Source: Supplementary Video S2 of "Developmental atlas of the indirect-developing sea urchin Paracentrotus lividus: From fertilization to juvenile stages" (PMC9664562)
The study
The authors describe and stage the development of this sea urchin from fertilization to juvenile, mainly by light microscopy of live specimens, including the larval coeloms and the adult rudiment that forms on the left side of the larval stomach.

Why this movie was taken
It belongs to the description of the rudiment at the primary podia papilla stage. It shows an untreated, unstained larva in anterior view, by transmitted light, in one panel. The black arrow marks the left axocoel, a coelomic compartment linked to the outside through the hydroporic canal and hydropore, and to the left hydrocoel through the stone canal. Es: esophagus; St: stomach. There is no fluorescent marker. The paper says larvae carry red-pigmented cells and calcified skeletal rods; neither is labelled here, nor is the yellow-brown mass near the arrow. Culture was at 18°C. Frame interval and scale are not given.

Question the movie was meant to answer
What, if anything, does the left axocoel do in a living larva at this stage?

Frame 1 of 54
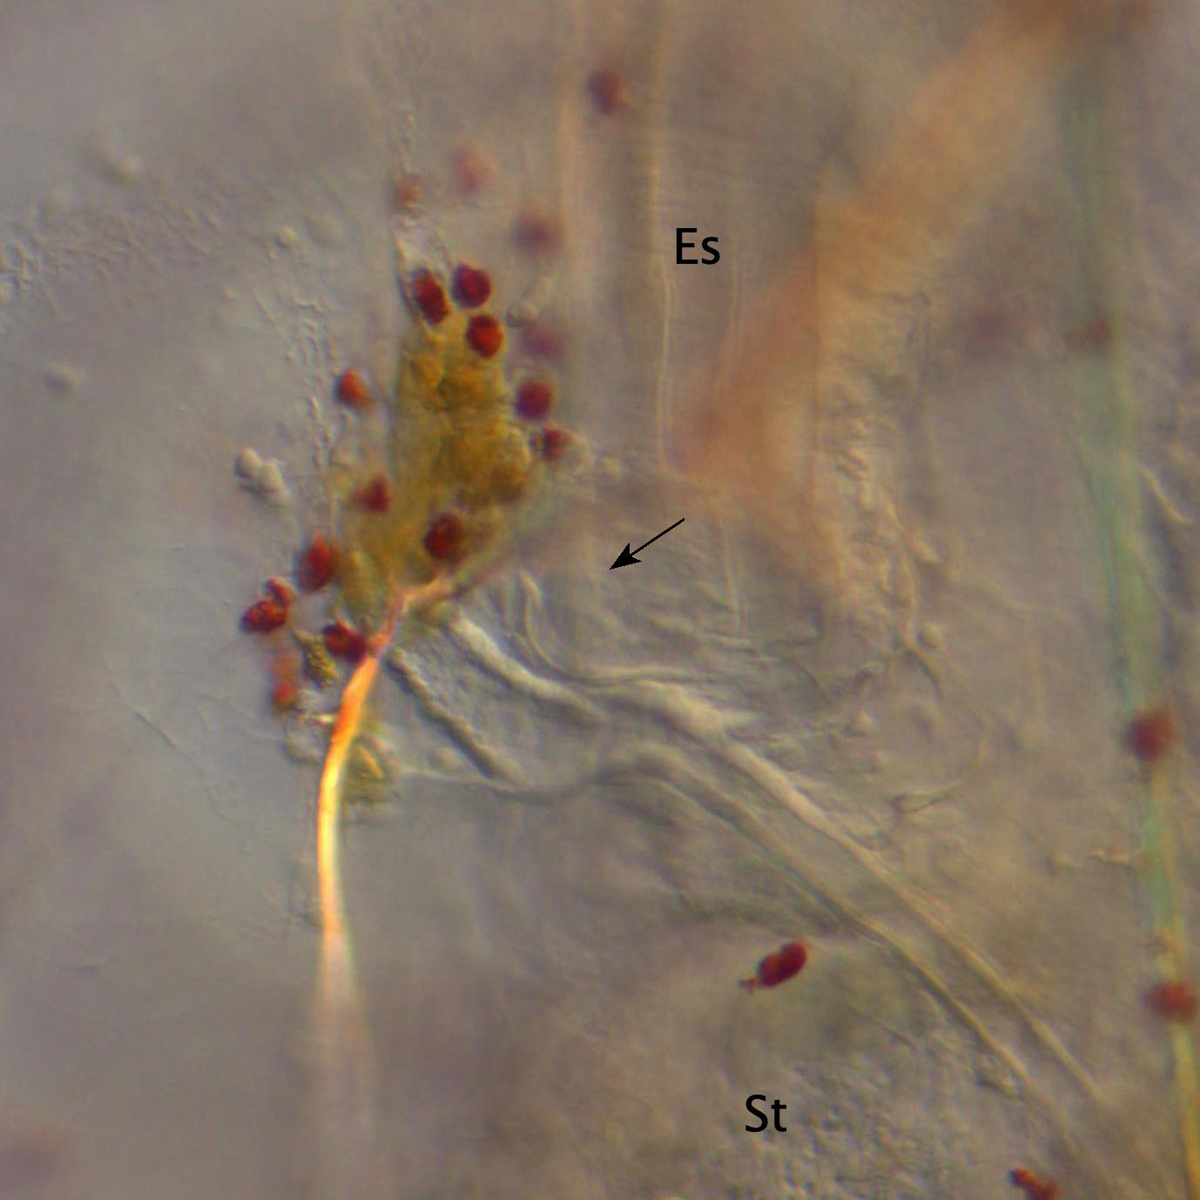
The system is the left axocoel of a feeding pluteus, a small fluid-filled coelomic sac lying beside the esophagus and just above the stomach. Its wall is a thin epithelium. The hydroporic canal joins the sac to the seawater outside through the hydropore, and the stone canal joins it to the left hydrocoel, which at this stage is forming the primary podia of the future adult. The axocoel is therefore a junction between the outside and the developing water vascular system. In other sea urchin larvae, cells lining the hydropore canal carry a cilium that may drive fluid outward, and podocyte-like cells in the left coelom suggest that it filters body-cavity fluid like a simple kidney (PMC12113024). The movie asks whether this axocoel is a passive reservoir or an active, perhaps contractile, chamber.

In this frame, fine curved walls and folds, visible without stain by their refractive edges, meet near the arrow, and longer paired contours run from there along the stomach. Some are probably canal or coelom walls, but I can't assign each one. Pigmented cells cluster around the unlabelled dark mass, and a strongly refractive rod beside it is probably larval skeleton, a useful fixed reference. The tissue looks intact, but one frame can't show whether the axocoel is contracted, relaxed or simply still.

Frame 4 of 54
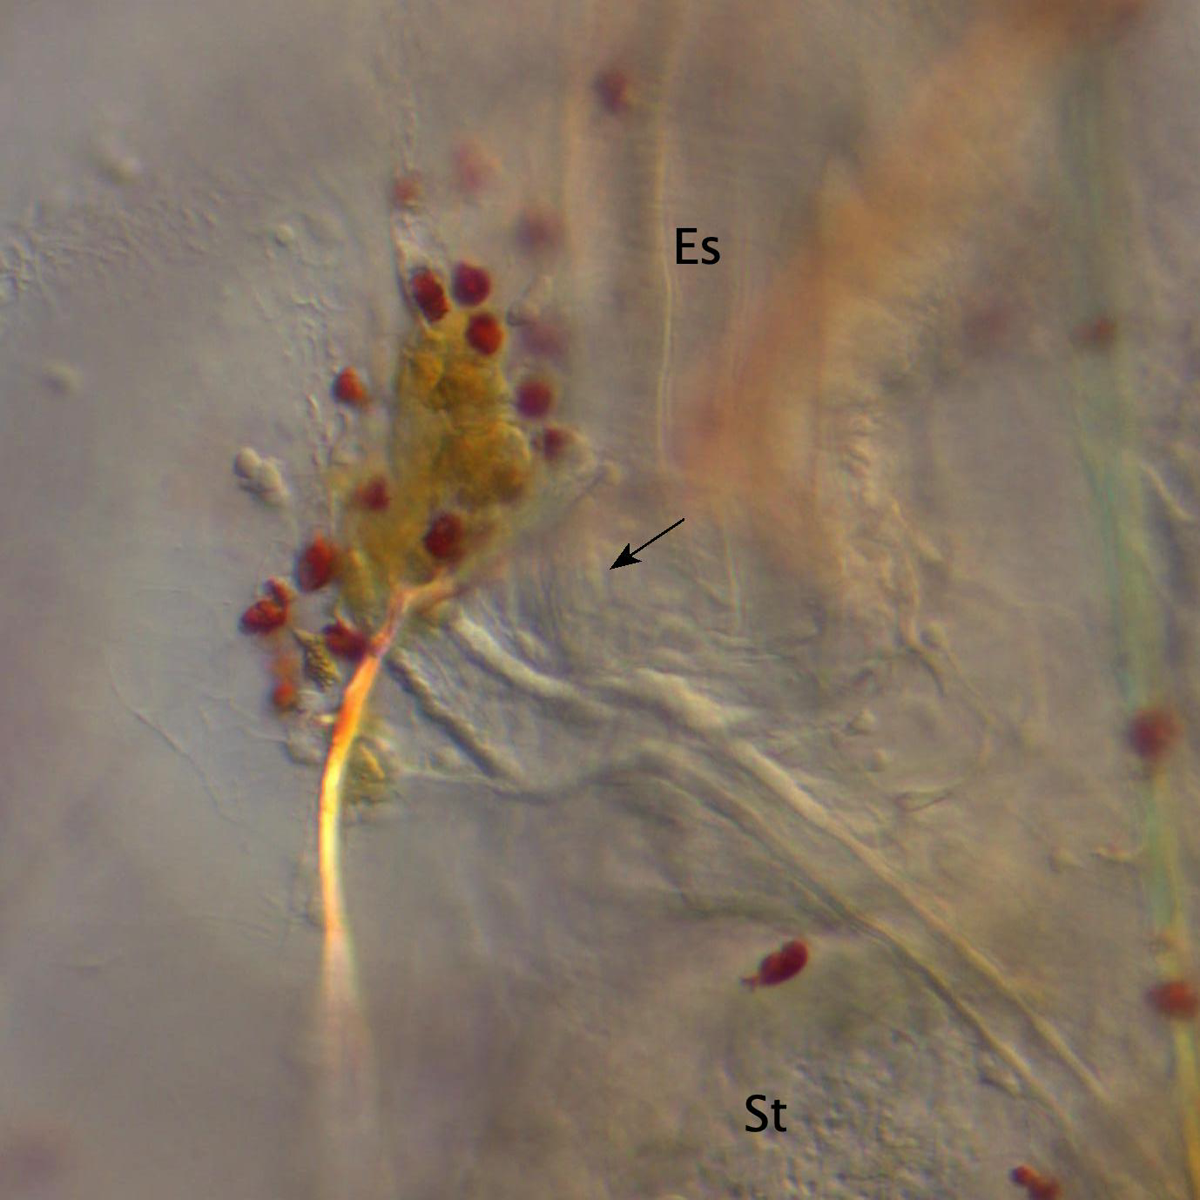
The axocoel region is moving: a thin wall beside the arrow shifts inward, toward the space the arrow marks, and this favours an active chamber over a passive reservoir. In the first frame this wall is a crisp curve lying close against the thick refractive band above the stomach. Over the next frames it moves progressively toward the arrow tip, and its lower stretch is no longer distinct along the band. The skeletal rod, pigmented cells and long contours beside the stomach barely move, so the whole larva hasn't drifted.

The simplest reading is the start of a contraction, probably by contractile cells in the coelomic wall, which would squeeze fluid toward whichever canal offers least resistance. No fluid flow is visible, however. The wall also softens as it moves, so part of it may have left the focal plane. A pull from the muscular esophagus is possible too, though its visible walls change little. Re-expansion and repetition would indicate a true pulse.

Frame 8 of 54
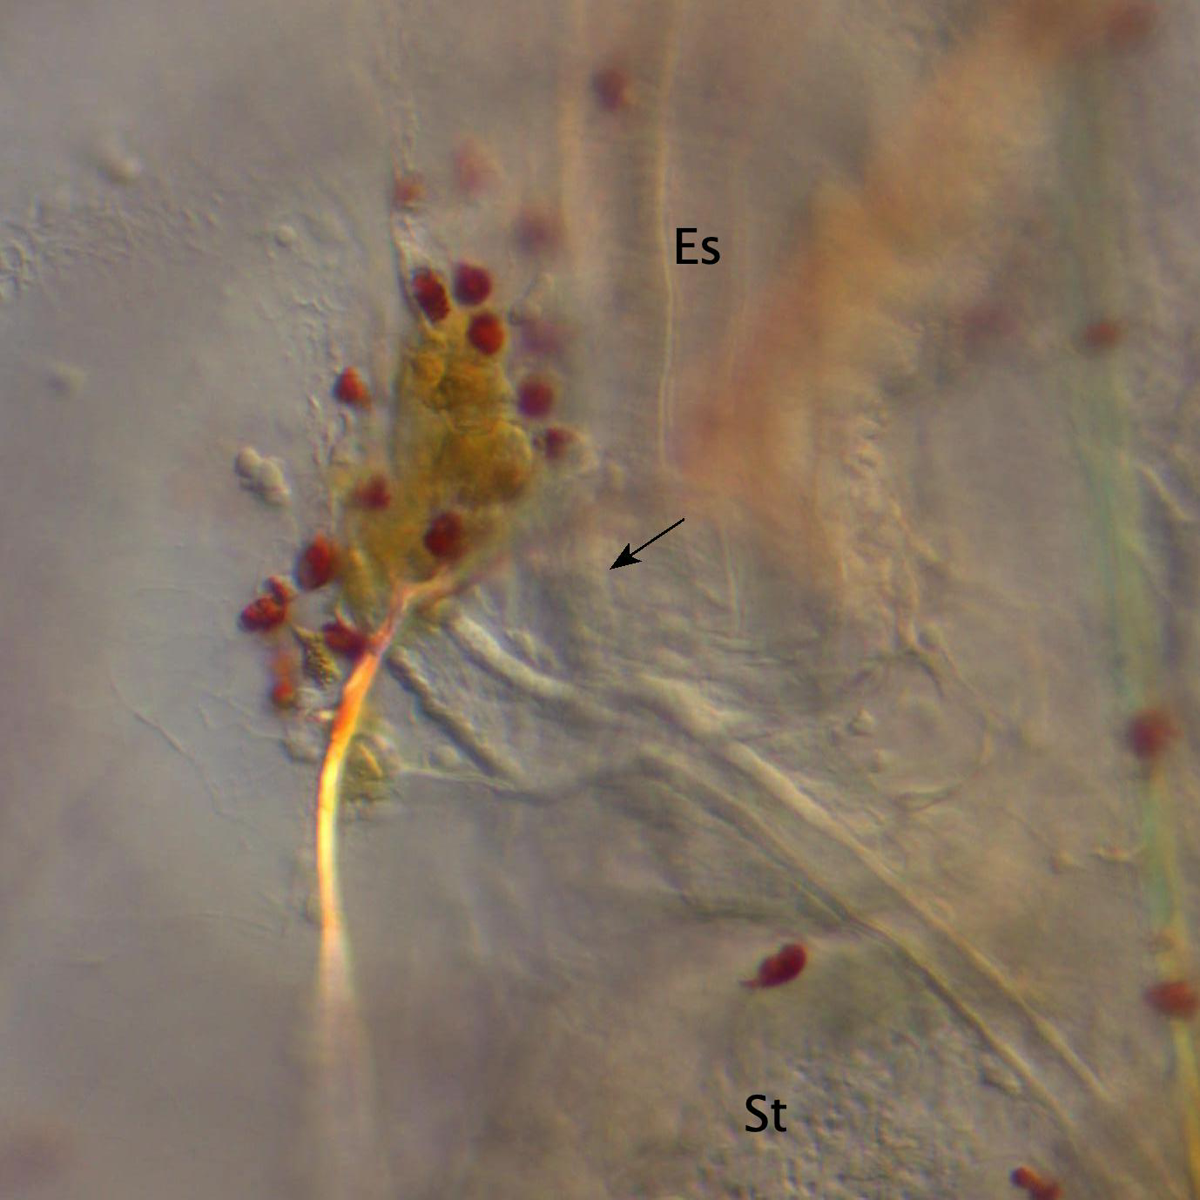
The axocoel finishes its inward stroke and then holds it. The wall keeps moving toward the arrow for the first two frames or so, then stops and stays displaced, with no re-expansion yet. The thin folds beside the arrow, still traceable as separate lines at the start, blur into a broad soft shadow, and the floor of the sac stays raised above its first level along the refractive band. The lumen has therefore probably narrowed from below as well as from the rod side. The skeletal rod stays sharp, so a general change of focus is unlikely. The wall has more probably folded or tilted out of the focal plane as the sac changed shape, which means its fading can't be read as a measure of lumen volume.

Contractile cells in the coelomic wall probably shorten and then stay shortened for several frames, giving a held contraction. The esophageal walls beside it show no matching constriction, which weakens the idea of a passive tug from swallowing without excluding it. I still see no fluid movement in either canal, and only the wall's return could show that this is a beat.

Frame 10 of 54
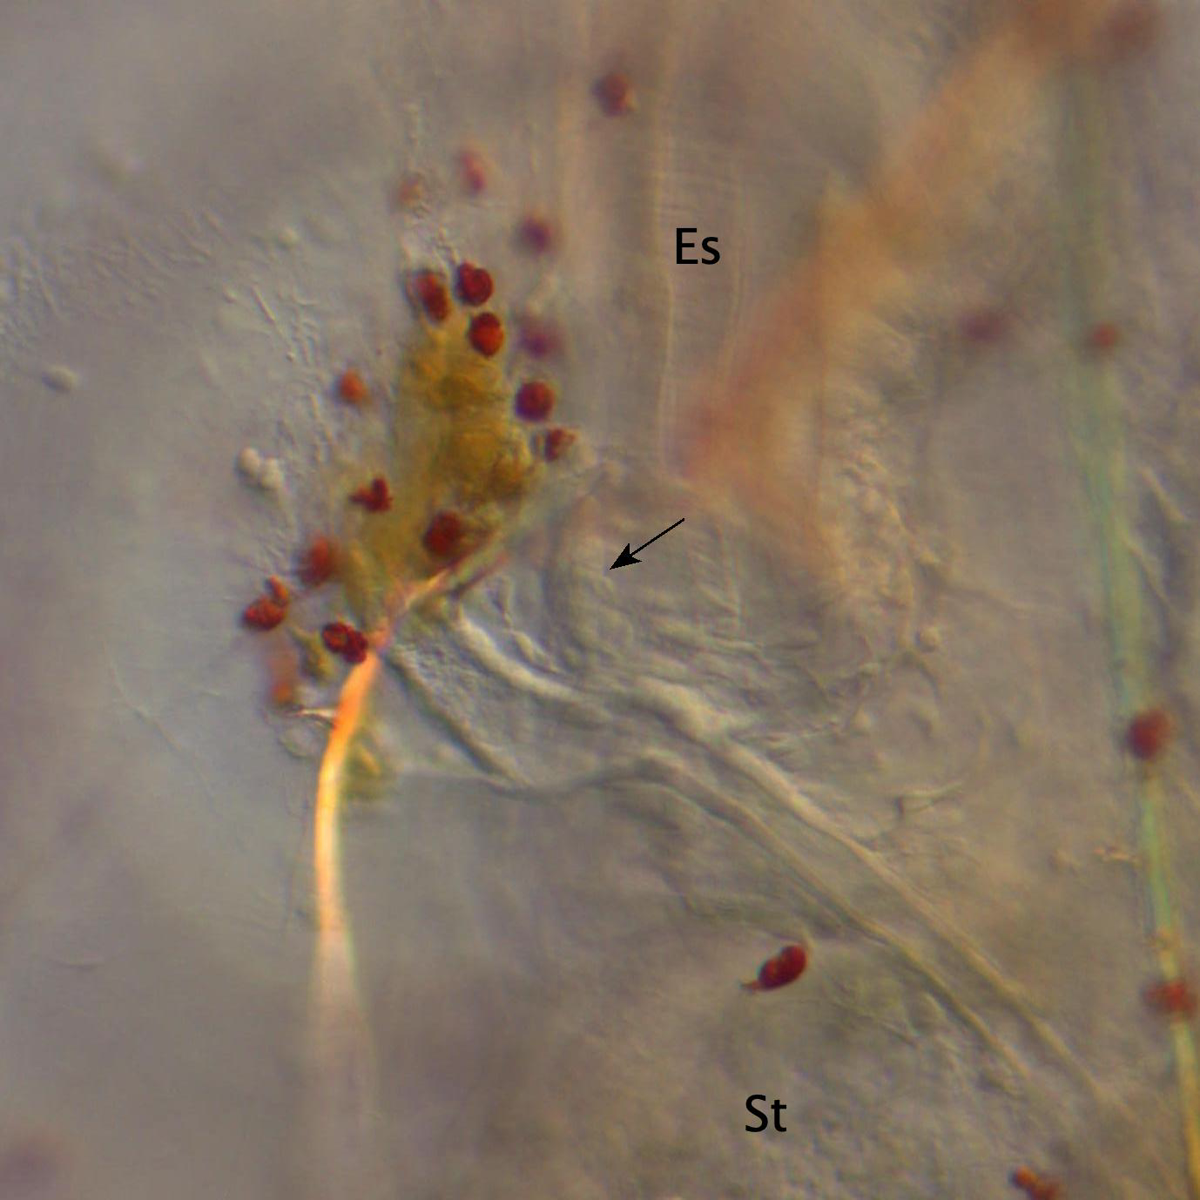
The axocoel shows no clear beat over this interval: its wall holds its shape at first, then comes back into view without obviously returning to its starting position. The soft shadow beside the arrow resolves into a curved epithelial fold, which stands about where the shadow was and descends toward the thick refractive band. This reappearance is mostly a focus change, because pigmented cells far from the axocoel sharpen at the same step while the stomach's granular texture blurs, so I don't count it as re-expansion.

It does show that the wall is a continuous, curved sheet with depth, visible only at certain levels. My earlier argument that the fading meant folding or tilting of the wall is therefore weaker, since a modest focus shift could contribute. The sac may still be contracted, or simply between movements. The refractive band and the long contours beside the stomach keep their course, and no fluid movement is visible. A pulse would have to displace the wall relative to these neighbours while focus stays constant.

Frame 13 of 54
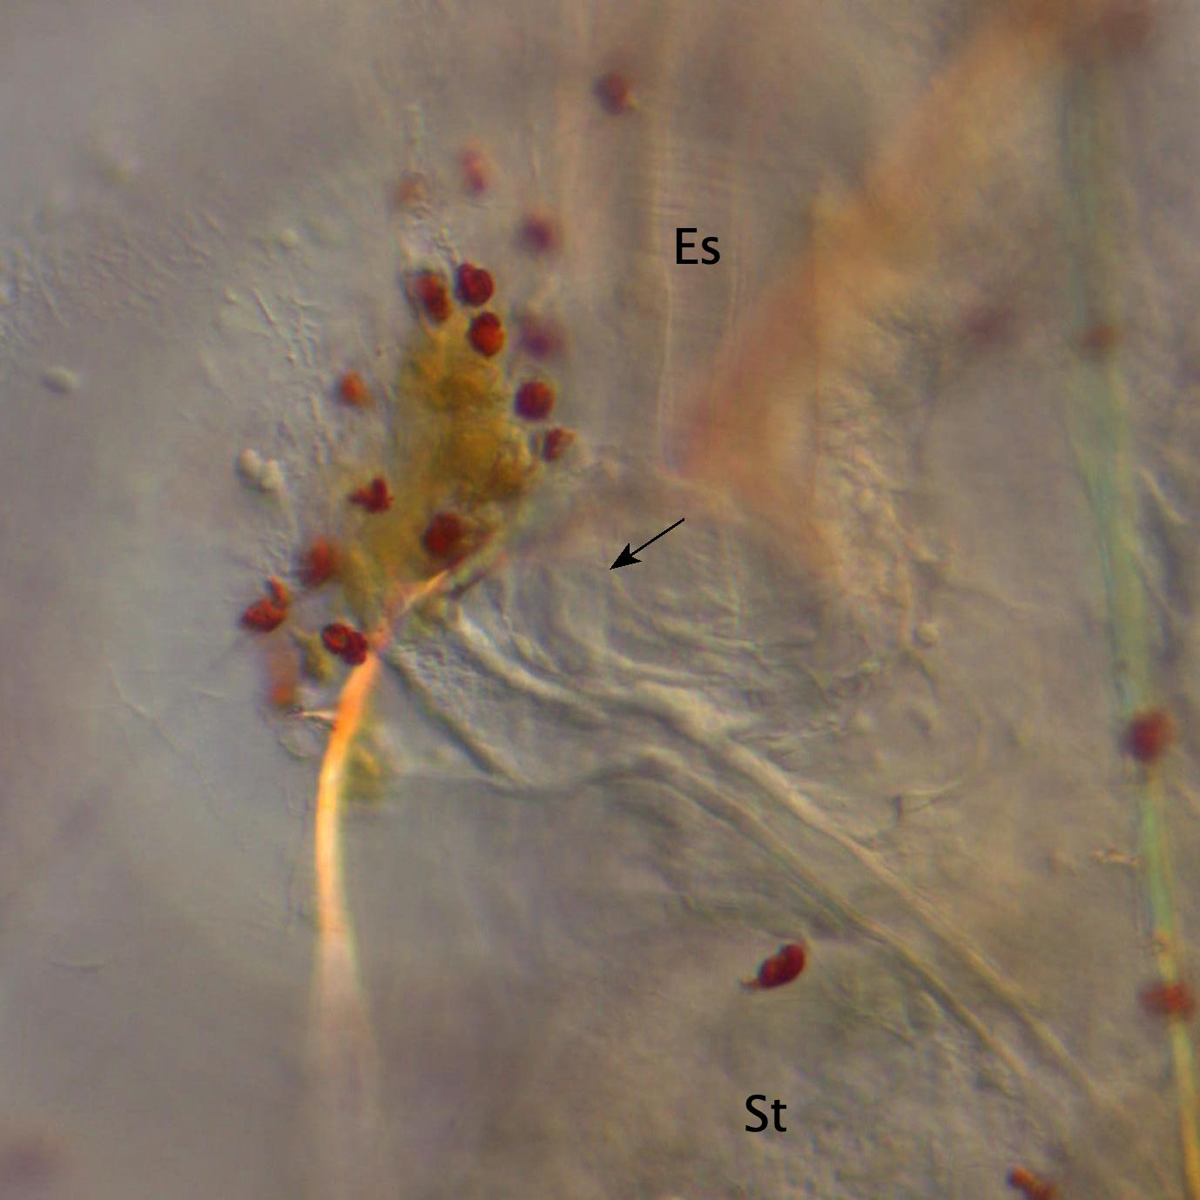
The axocoel now begins to re-expand: its wall moves away from the arrow, back toward the skeletal rod and pigmented cluster, widening the space the arrow marks. The movement proceeds in one direction across the interval. By its end the wall has come only part of the way back toward its position in the first frame, and its lower part is again a traceable curve running toward the refractive band. Nearby pigmented cells, the rod and the long stomach contours hold their position and sharpness, so drift or refocusing explains this shift poorly, although some cells on the far side of the larva blur slightly and the wall's upper part fades.

With the earlier inward shift and hold, this supports one slow contraction followed by a relaxation that is still under way. Contractile cells in the coelomic wall probably relax, letting elastic recoil or fluid pressure refill the sac. Fluid could enter from the hydroporic canal, the stone canal or both, but no flow is visible. The esophageal walls stay still, further weakening a swallowing explanation. A second inward stroke would be needed to show rhythm.

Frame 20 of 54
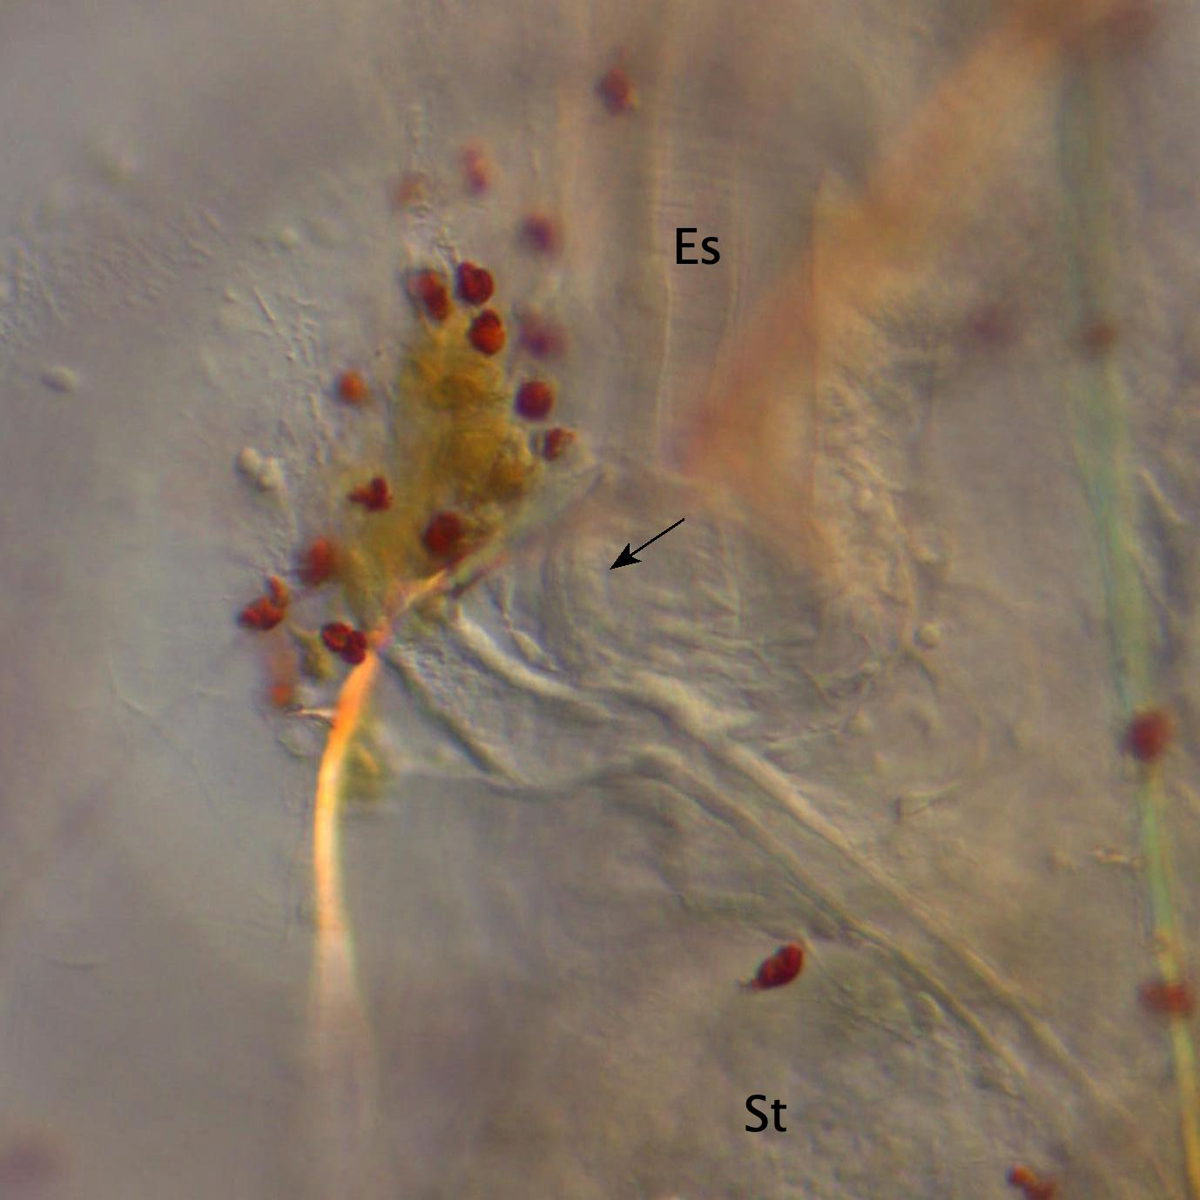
The axocoel completes its first re-expansion and then starts a second contraction, which makes this a repeating pulse and not a single twitch. Its wall continues outward for two or three frames until it lies close against the short folds beside the skeletal rod, about where it stood in the first frame. A smooth, clear zone, probably the fluid-filled lumen, opens between the wall and the folds at the arrow tip. The wall then forms a crisp arc, turns back toward the arrow, and by the end is a softer, straighter edge well inside its outermost position.

The wall reaches its full outward position about fifteen frames after its first one. The rod and nearby pigmented cells shift by only a small fraction of the wall's travel, and the short folds beside the band move no more than they do, so the stroke is local. Contractile cells in the coelomic epithelium probably let go, recoil or incoming fluid rounds out the sac, and the cells then shorten again. The esophageal walls show no matching squeeze. Which canal carries the fluid remains unseen.

